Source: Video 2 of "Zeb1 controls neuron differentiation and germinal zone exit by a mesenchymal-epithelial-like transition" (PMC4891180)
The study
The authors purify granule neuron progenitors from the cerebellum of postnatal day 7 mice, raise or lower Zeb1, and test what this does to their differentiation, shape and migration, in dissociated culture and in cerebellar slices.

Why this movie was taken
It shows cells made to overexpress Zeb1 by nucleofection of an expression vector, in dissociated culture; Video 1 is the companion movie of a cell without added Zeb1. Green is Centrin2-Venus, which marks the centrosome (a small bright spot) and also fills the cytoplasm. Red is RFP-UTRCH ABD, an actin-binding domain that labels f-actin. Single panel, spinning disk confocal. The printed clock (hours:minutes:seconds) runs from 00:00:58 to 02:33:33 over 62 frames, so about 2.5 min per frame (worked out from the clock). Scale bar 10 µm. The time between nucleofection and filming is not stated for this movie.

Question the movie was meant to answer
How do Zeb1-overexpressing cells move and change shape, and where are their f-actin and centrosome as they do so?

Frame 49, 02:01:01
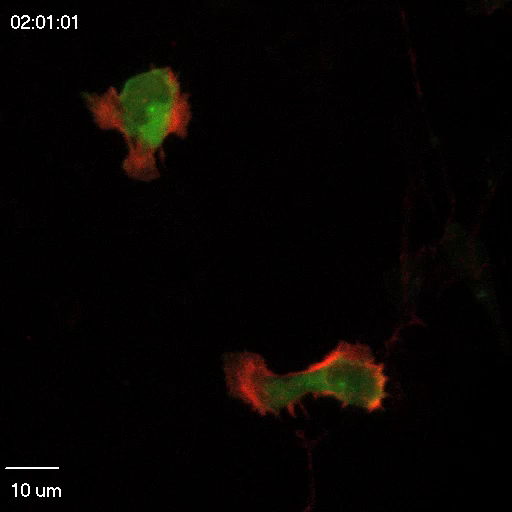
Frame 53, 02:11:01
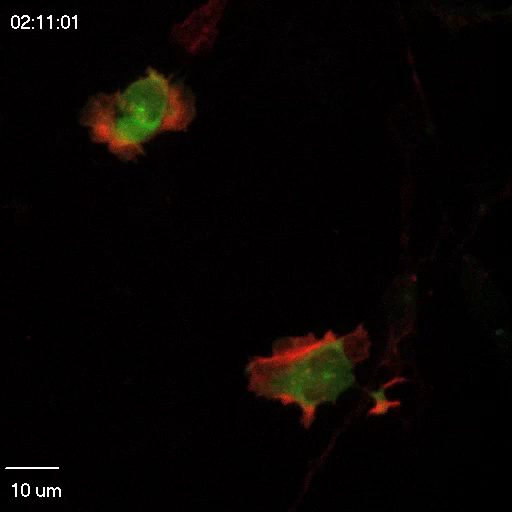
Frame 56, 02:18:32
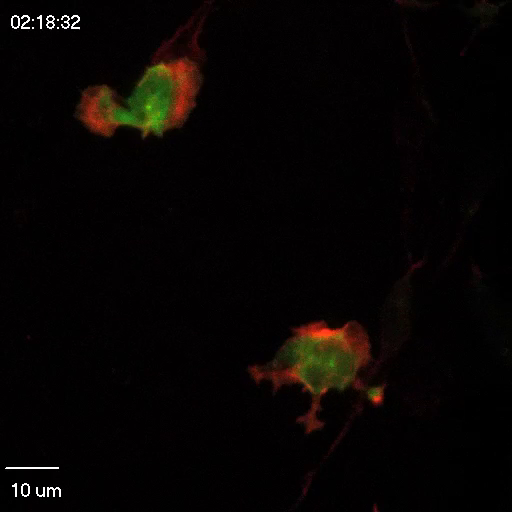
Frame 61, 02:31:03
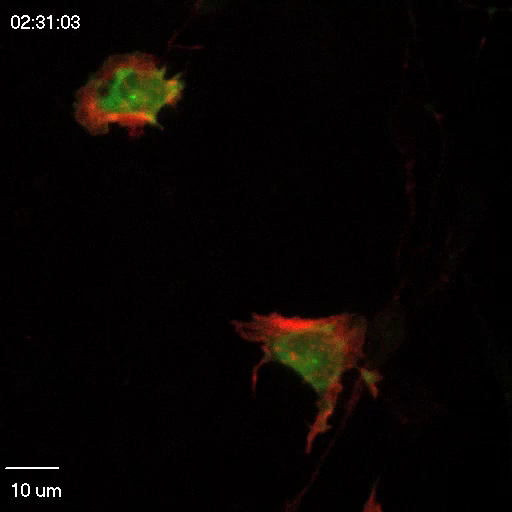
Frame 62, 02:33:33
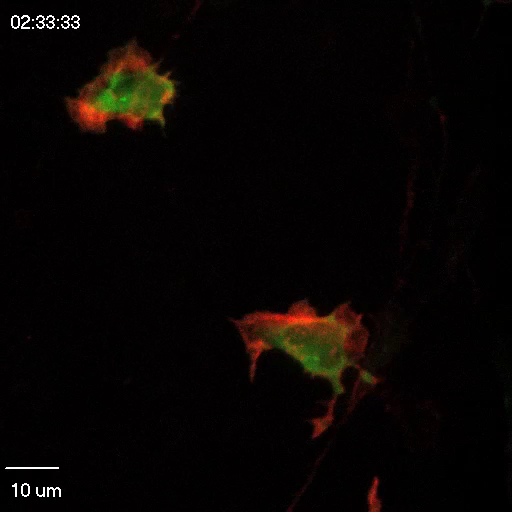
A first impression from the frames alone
Spread cell tears off an apparently nucleus-free and centrosome-free rear fragment that stays protrusive. In the frames, the body pulls away from a UTRCH-rich rear lobe at 02:03-02:08. A spot bright in both reporters sits at the neck around 02:06. The lobe then extends arms (02:11), rounds up (02:16-02:23) and sends out spikes again (02:28-02:31). It keeps a Venus-filled part and an f-actin-rich part. The nucleus-like dark area and the main Centrin2 spot stay with the body. Other motile cells are known to shed rear cytoplasm, and cell fragments can keep their actin dynamics. Inference: strong adhesion plus contraction could make a Zeb1-raised neural cell shed a piece of itself, as strongly adherent mesenchymal cells can. The background does not mention this. A thread may still connect the fragment to the body.

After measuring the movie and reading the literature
Cell's torn-off rear piece is probably still tethered
In one event in one Zeb1-raised mouse cerebellar cell, a rear piece that looks torn off lies at the end of a faint thread that may still join it to the cell, and it shrinks over 25 minutes, so true shedding is not shown.

First, the limit: this is one event in one cell, and whether the piece is joined to the cell cannot be proven from this movie. Photobleaching across the gap and a membrane label would be needed.

A crawling cell must pull in its rear. If the rear sticks, it thins to a retraction fibre that may carry a swelling, later pulled in or left behind. Video 2 shows such a rear lobe in the lower Zeb1-raised cell. It is part of the body in frame 50, on a broad neck in 51, and a separate bright blob in frames 52-62. It extends arms, becomes compact and grows spikes again. The body keeps a Centrin2-type spot, top-ranked in 12 of 13 frames; no comparable spot stands out in the lobe, though a weak one is possible.

Does it tear off? A faint thread is visible by eye in six frames. Along the brightest path it exceeds the neighbouring cell's process in green in 11 of 11 frames and is greener in 10 of 11. But stricter tests are mixed. Against paths across equally wide gaps elsewhere round the cell, its contrast stands out in only 3 of 11 frames and its minimum in none; many of those paths probably cross the cell's own lamellae. Around the lobe, the side facing the body is brightest in 5 of 11 frames. So a thread is likely, but not established in every frame.

The lobe shrinks from 8.4 to 3.3 um2 over 25 minutes and its summed Venus falls 52-60%, while its mean brightness is flat and the body does not fade. Bleaching does not explain this. Draining into the body would, but so might a change in height or leakage; this is untested.

Swellings on thin strands were seen in all 3 other movies opened, two of them controls; complete shedding was seen in none. These were looked at, not counted. Nothing ties the event to Zeb1, and nothing here excludes a difference in rate.

The source passages found describe amoeboid motion, isotropic actin and an unpolarised centrosome. Figures 2, 5, 7 and 9 do not show the lobe. Swellings on retraction fibres and fragmentation after failed rear retraction are known.

I judge a still-tethered, retracting rear lobe most likely (about 65%), with separation within the movie about 22%. Cause, mechanism and any Zeb1 effect are inference only.

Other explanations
1. True separation within the movie, with the thread a broken fibre and/or the neighbour's process: about 22%. For: weak link in frames 53, 54 and 60 and failure of the matched-gap test. Against: thread brighter than the process in 11 of 11 frames. A closed-off piece can also shrink in projection by changing height or leaking, so shrinkage does not exclude this. 
2. Tethered at the end but on its way to release (migrasome-like or similar): about 9%. For: 2-3 um swelling on a fibre. Against: appears within one or two frames from actin-rich lamella, whereas migrasomes are described as forming over hours. 
3. Part of the dim neighbour: about 2%. Against: continuous with the bright body in frames 50-51 and far brighter. 
4. Display, focus or compression artefact: about 2%. Against: both channels, 11 successive frames. Focus or height change could still explain part of the signal loss.

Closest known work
Nearest opened: PMC11473597 (keyword passages), migrasome review: retraction fibres trail from the rear of migrating cells with swellings of 0.5-3 um. Same: swelling on a rear strand. Differs: slow growth over hours and left behind; here minutes, from lamella, protrusive and shrinking. 
PMC7842913 (opened by keyword): failed rear retraction leads to elongation and fragmentation in cells with a bacterial effector that activates RhoA. Same: rear detachment fails. Differs: cause, cell type, and fragmentation is established there. 
PMC12341899 (abstract opening only): enucleated cells still locomote. PMC12887596 (abstract only): migrasomes in amoeboid Dictyostelium. 
Left as new: at most one example of a rear lobe in a Zeb1-raised granule neuron progenitor. No paper on that was found.

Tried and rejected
A check: control paths ended in background, so their minima are biased low; not used as support. A check: profile on the brightest path, biased towards a ridge. A check: matched-gap null, mostly failed (3 of 11 by contrast, 0 of 11 by minimum), though probably contaminated by the cell's own lamellae. A check: lobe-centred ring, mixed (5 of 11). Bleaching rejected as the cause of signal loss because the body does not fade. My first wording that the thread was established in every frame is withdrawn. Not done: stage-drift correction, counting of knobs per cell-hour, continuity measurement in Videos 1, 3 and 4. Searches on neural crest, leukocyte and adhesive-splitting fragments gave no closer paper.

